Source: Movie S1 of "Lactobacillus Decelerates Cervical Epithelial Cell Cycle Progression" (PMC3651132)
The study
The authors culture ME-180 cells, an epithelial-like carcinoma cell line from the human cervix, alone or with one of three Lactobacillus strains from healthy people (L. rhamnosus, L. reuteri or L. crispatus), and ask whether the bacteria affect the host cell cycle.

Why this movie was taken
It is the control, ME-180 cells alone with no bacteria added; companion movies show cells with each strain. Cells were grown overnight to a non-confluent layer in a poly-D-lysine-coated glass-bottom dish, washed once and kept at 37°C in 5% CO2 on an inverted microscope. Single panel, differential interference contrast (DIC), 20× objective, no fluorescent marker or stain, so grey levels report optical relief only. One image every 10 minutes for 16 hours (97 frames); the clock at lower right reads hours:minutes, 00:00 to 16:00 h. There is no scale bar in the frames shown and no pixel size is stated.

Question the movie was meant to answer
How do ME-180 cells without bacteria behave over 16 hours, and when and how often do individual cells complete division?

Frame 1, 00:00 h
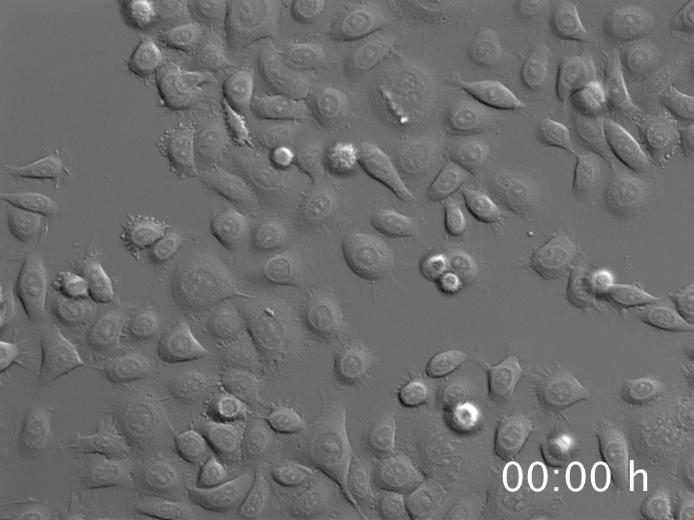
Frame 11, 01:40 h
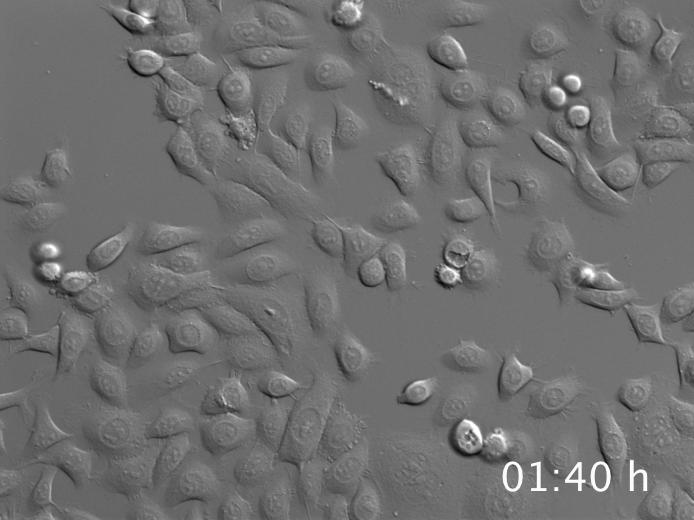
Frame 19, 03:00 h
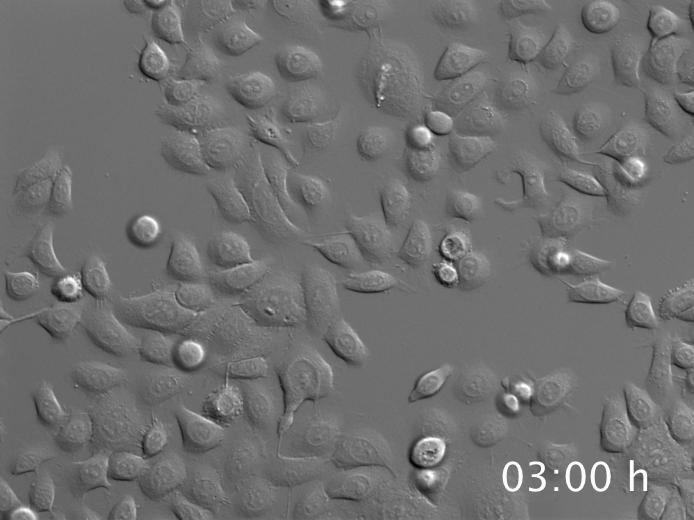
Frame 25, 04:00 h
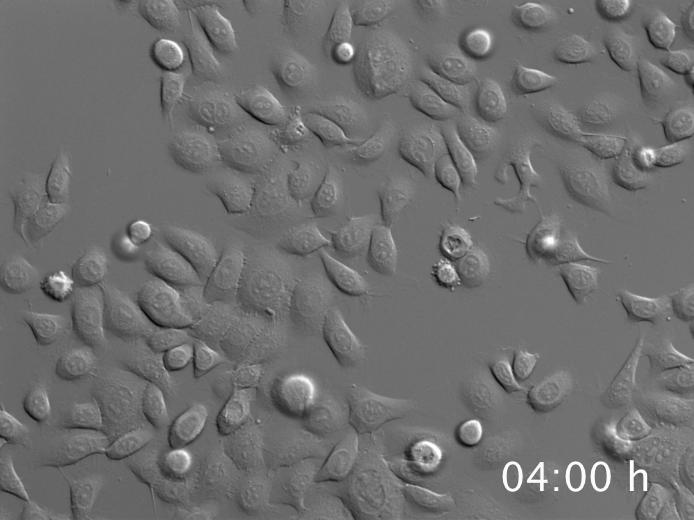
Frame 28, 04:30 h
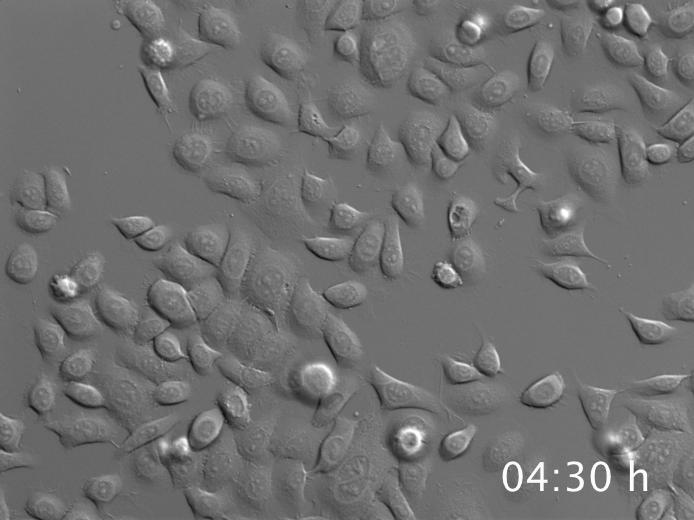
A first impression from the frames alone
A linear row of granules appears to turn through roughly half a revolution in one flat cell, then disappears. The earlier notes miss this. The row is steeply tilted and almost unchanged from 00:00 to 01:20. It is nearly horizontal by 01:40-02:10, tilted the opposite way at 02:40, upright at 03:00-03:10, and tilted again at 03:30. It is no longer clear at 04:00. The sampled frames fit a turn in one direction that starts after a still period, with the row staying roughly straight. Seen: the row and its changing angle. Inference: it may ride on a rotating nucleus or cytoskeleton, or be a chain of particles carried on the dorsal cortex by swirling actin flow. A chain of contaminating microbes in this bacteria-free control is a less likely reading that should be excluded. DIC shear changes contrast with angle, but would not by itself make an object turn.

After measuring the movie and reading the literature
A granular strand makes a half-turn on one cell
In one broad, apparently two-nucleus cell (1 of 1 such strands noticed), a row of shiny granules about 40 pixels long turns roughly half a circle in two and a half hours, while the nucleus beside it hardly turns over the first hour that could be measured; what turns it is unknown.

First, what could not be tested: the strand's height, material and driving force. The movie is single-plane and unlabelled, so cause is inference, and everything below rests on one strand in one cell (n = 1; none noticed in three other movies).

A very broad, thin ME-180 cell carries a row of unequal bright beads, with a fine tip at one end and a large blob at the other. These unlike ends make its direction unambiguous. For about 70 minutes it hardly moves. Between frames 8 and 23 (01:10 to 03:40 h) it turns about 187 degrees counter-clockwise as displayed, so tip and blob exchange places. Template matching gives the same steps within about 11 degrees, and field shifts are 0.6 px or less. The reported turn is real. It then steps back about 25 degrees at frame 24.

The reported disappearance is not supported, though persistence is not proven. Beads dim from frame 20, but a straight edge continues from them, and one of similar hand-picked length remains to about 07:10 h. Against this, automatic lengths scatter widely and the late edge is no stronger than ordinary edges. The strand also kinks at times.

What turns it? Not the nucleus, at least early: nuclear texture matches best at +6 degrees while the row turns 39 (frames 8-14). During the fastest part the nuclear matches are too poor to use, some peaking at +66, +156 or -90 degrees at low correlation. The blob crosses the nuclear outline while staying sharp, and the tip reaches the cell margin. I infer debris or a fibre on the upper surface, moved locally and later covered, at about even odds. An internal strand is the main rival. Other granules on the cell did not visibly swirl, and debris in S4 kept its orientation, both against a general surface flow. Microbes are less likely, since the beads are unequal and brighter than the lactobacilli seen in companion movies, but no stain excludes them. A metaphase plate is rejected because nuclei lie beside the row.

The passages read, Figures 1 and 2 and the supplement do not mention it. The nearest known result is Caco-2 cells, where beads on the upper membrane rotate at similar speed, but clockwise and with the nucleus. Rods turning on membranes and fibre uptake are known too. This is one measured example of a known kind, of modest interest.

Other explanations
1. Row rides on a rotating nucleus: about 5% overall. Excluded by measurement only for frames 8-16, with the row as positive control. During the fastest part (frames 16-23) it is untested: best matches were 14-23 +12 (r 0.43), 16-22 +6 (0.31), 16-23 -90 (0.31), lower nucleus 18-21 +66 (0.42, against 0.40 at zero), both nuclei 10-23 +156 (0.40), none with a clear peak. By eye the two-nucleus axis shifts by about 30 degrees.
2. Internal structure (vesicle row on a cytoskeletal bundle, or a fibre already inside) turned by cytoplasmic movement: about 30%. For: later it looks like a ridge inside the outline. Against: tip at the margin, sharp beads over the nucleus.
3. Chain of microbes: about 8%. Against: unequal beads (about 2-10 px), brighter than the lactobacilli of the companion movies, no clear lengthening (hand-picked ends), no other microbes noticed. Exposure differs between movies and there is no stain, so not excluded.
4. Metaphase plate of a flat mitotic cell (my first idea): rejected; nuclear outlines and nucleoli lie beside the row.
5. Particle tumbling in the medium: unlikely; still for 70 min, moves with this cell, turns one way over frames 8-23.
6. Chance alignment or jitter: rejected for frames 8-23; tip, blob and beads are followed and the turn is monotonic.
7. Drift, splice or DIC artefact: rejected.

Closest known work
Nearest: PMC12387757 (opened at passages). DIC of isolated Caco-2 cells: nucleus and cytoplasm rotate clockwise from above at about 50 deg/h, and microbeads on the dorsal membrane rotate too, driven by dorsal actomyosin. Same: DIC, carcinoma-derived epithelial cell, object carried round over hours at a similar speed. Left as new: a long strand, about half a turn and then a step back, counter-clockwise as displayed (true handedness unverified), in a non-isolated cell, with the nucleus not following in frames 8-16; n = 1.
PMC5638882 (opened at passages): gold nanorods rotate on the A549 membrane before and during uptake; nanometre rods, fast rotation.
PMC12998087 (opened at passages): macrophages bend and take in long fibres, with a proposed rotational force; no half-turn on an epithelial cell.
PMC6549298 and PMC6588221, opened at passages: asbestos uptake by macrophages, nanowire uptake by A549 cells; no such turn in the passages returned.
PMC5355243 (opened at passages): fibres trapped in the cleavage furrow can give binucleated cells; no rotation.
PMC6432717 (not opened, abstract only): chiral actin swirling in fibroblasts, not in epitheliocytes.

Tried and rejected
A first PCA script printed nothing and was replaced by a check. Higher PCA thresholds often isolate only the blob and give meaningless angles; the lowest was used. Automatic line extents (26-68 px) are too noisy to support constant length, and the null shows that the late edge is no stronger than ordinary edges. Nuclear registration after frame 16 failed, with peaks at +66, +156 and -90 degrees at r 0.31-0.42. DIC shading changes with angle, which also weakens rotation matching of nuclei at large angles. Metaphase plate dropped. S4 debris stays put, against a general turning of debris. No automatic search for straight rows in other movies.

